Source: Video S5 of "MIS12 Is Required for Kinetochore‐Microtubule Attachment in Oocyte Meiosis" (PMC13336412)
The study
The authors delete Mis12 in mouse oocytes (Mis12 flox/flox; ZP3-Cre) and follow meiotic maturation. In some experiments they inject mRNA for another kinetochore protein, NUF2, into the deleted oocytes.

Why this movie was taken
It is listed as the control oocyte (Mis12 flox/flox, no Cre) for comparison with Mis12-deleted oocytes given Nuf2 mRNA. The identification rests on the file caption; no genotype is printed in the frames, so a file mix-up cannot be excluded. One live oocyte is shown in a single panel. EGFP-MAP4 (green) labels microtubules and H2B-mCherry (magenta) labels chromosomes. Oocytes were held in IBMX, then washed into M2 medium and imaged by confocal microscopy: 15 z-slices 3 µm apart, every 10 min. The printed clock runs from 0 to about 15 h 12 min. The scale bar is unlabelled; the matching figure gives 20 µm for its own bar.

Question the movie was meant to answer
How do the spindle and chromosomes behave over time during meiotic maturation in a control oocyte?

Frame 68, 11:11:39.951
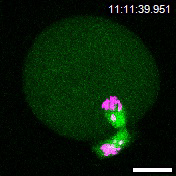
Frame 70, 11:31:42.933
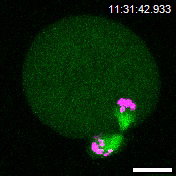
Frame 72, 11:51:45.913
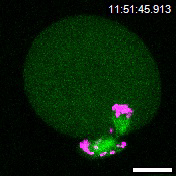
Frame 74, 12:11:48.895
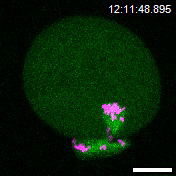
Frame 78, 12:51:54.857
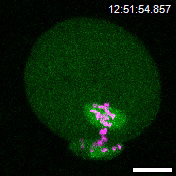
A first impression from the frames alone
A chromatin chain spans the division site, in line with the new metaphase II band. Seen: faint H2B signal at the polar-body border (frames 70-72) becomes two pieces (74), then a bright beaded chain (76-79). Its egg-side end meets the chromosome band. In frames 78-81 the chain continues the line of the band, close to where the MAP4 cone last met the furrow. It has split by frame 81 and the gap then widens. Known: after homologues segregate, chromatin spanning the cut is not expected. Inference: polar-body chromosomes lying over the egg by chance need not stay lined up with the spindle equator. The alignment therefore slightly favours a real link, such as trapped or unresolved chromatin, a tether that sets spindle orientation, or exchange through an unsealed bridge. Projection remains a serious alternative.

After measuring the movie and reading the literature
Polar-body chromosomes seem to touch the egg's chromosomes
In one mouse egg, a line of chromosomes appears for about half an hour to join the egg to its first polar body; it is most likely polar-body chromosomes overlapping the egg in a flattened image, but the test that would prove this needs the original depth slices, so a brief real contact cannot be excluded.

The test that would settle this, the original depth slices or a membrane label, cannot be run on the published file. What follows is one oocyte.

After the first meiotic division the egg and its first polar body should share no chromosomes. Here a line of H2B-labelled pieces seems to join them. Dim pieces appear beside the polar body at frames 70-72, become two at 74, and form a bright chain at 78-80. The measured link is weak or absent through frame 76, peaks at 148 in frame 80 and is gone by 83. It lines up with the egg's chromosome band only at frames 80-82.

A bridge left from anaphase is unlikely. The microtubule midzone holds almost no H2B in seven of seven frames (68-74), though a lagging chromosome reads full brightness at 67-68. A tether steering the spindle is also unlikely: the axis was set at frame 76, before the link, and kept for about 100 minutes after it.

The likeliest reading, about 75%, is overlap: polar-body chromosomes seen through a flattened image. The first piece is continuous with polar-body chromatin, and early pieces are dim. The polar body's own signal falls by more than half, as if it moved in depth. After the split the last bead stays with the polar body while the plate moves away.

Several results do not help this reading. During the link the bead kept its sideways distance to the plate better than to the polar body, although the tracker hopped between beads. The beads were then as bright as egg chromosomes. The polar body dimmed before, not while, the beads brightened. Egg signal rose by over a third at frames 72-76, before any link; clipping makes this hard to read. The MAP4 test was uninformative. The upper bead may have joined the plate. A brief contact or transfer therefore remains possible (about 6%).

One of five other movies repeats the picture: the Figure 2A control, where the polar body visibly overlaps the egg spindle. Four movies of Mis12-deleted oocytes given an mRNA show no chain after division, only stray spots near the border. In these the polar body sits to the side, so nothing follows about genotype.

The paper's retrieved text and supplement do not mention the chain. No figure image could be opened, Figure 4D included. The nearest paper opened, on the mouse meiotic midbody, concerns proteins and sealing.

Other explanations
A. Chromatin bridge left from anaphase I, about 5%. For: beads near the division site at f74-75; a lagging egg-side chromosome at f67-69. Against: midzone empty of H2B at f68-74 in 7 of 7 frames. H2B-free ultrafine threads are untested.

B. Tether that orients the MII spindle, about 2%. For: chain and band in line at f80-82. Against: axis set at f76, before the link, and kept for about 100 min after. A spindle parallel to the cortex points its equator at a nearby PB anyway (inference).

C. Real contact or chromosome exchange through an unsealed bridge, about 7%. For: the upper bead's uncertain fate; bead-plate offset steadier than bead-PB offset during the link; egg H2B rise at f72-76. Against: egg H2B is the same at f79 and f83 (49.3k, 49.4k), and its rise came before the link. One dyad of 20 is about 5%, below the fluctuation, so the test is weak.

D. An egg chromosome lying low supplies the upper bead, with overlap for the rest, about 10%. For: egg-side pieces at (117,123) f76 and (115,123), (110,132) f77.

E. Noise or splice, under 1%.

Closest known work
Nearest opened: PMC10654508 (passages), mouse meiotic midbody and abscission. Same: egg-PB1 junction through telophase I; a cap limits protein leakage, and a remnant between egg and PB suggests abscission. Differs: proteins, not chromosomes; no chromatin chain in the passages read. Left as new: only a two-dimensional picture of chromatin apparently spanning the junction, not a demonstrated link.

PMC7760350 (opened in passages): PB1 midbody remnant and tethered polar bodies. Same: a PB1-site structure proposed to influence meiosis II. Differs: ascidian, no chromatin link.

PMC2765619 (opened in passages): Bub3 knockdown in mouse oocytes. Same: lagging chromosomes at anaphase I. Differs: knockdown, no later chain in the passages read.

PMC4418673 (opened): nothing usable for the words searched.

PMC4207608 (opening only, a check, not opened): Drosophila Top2 loss, heterochromatin fails to separate in meiosis I.

Ten searches gave no title or opening describing this in a control mouse egg.

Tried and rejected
- MAP4 on chain versus flanks: 1-14 units higher at f75-85, like the 6-16 seen on early chromosomes (bleed-through or signal), so uninformative; from f86 the box takes in the egg spindle.
- Egg H2B area and intensity as a test of gain: clipped and too noisy.
- Two-cluster link metric: false hits in s007 at f46-52, which are before division (anaphase is near f55), because my start frame was too early.
- Following the upper bead through f79-83: ambiguous at 10 min per frame.
- A control-only effect (2 of 2 controls, 0 of 4 Mis12-deleted oocytes given an mRNA): not claimed. Six oocytes; the PB flattens over the egg in both controls and sits to the side in the others, so position confounds genotype.
- My first draft said the bead's PB-like motion and PB dimming matched the link in time. Rechecking a check showed the motion holds only after the split and the dimming came first; the likelihood was cut from 85% to 75%.

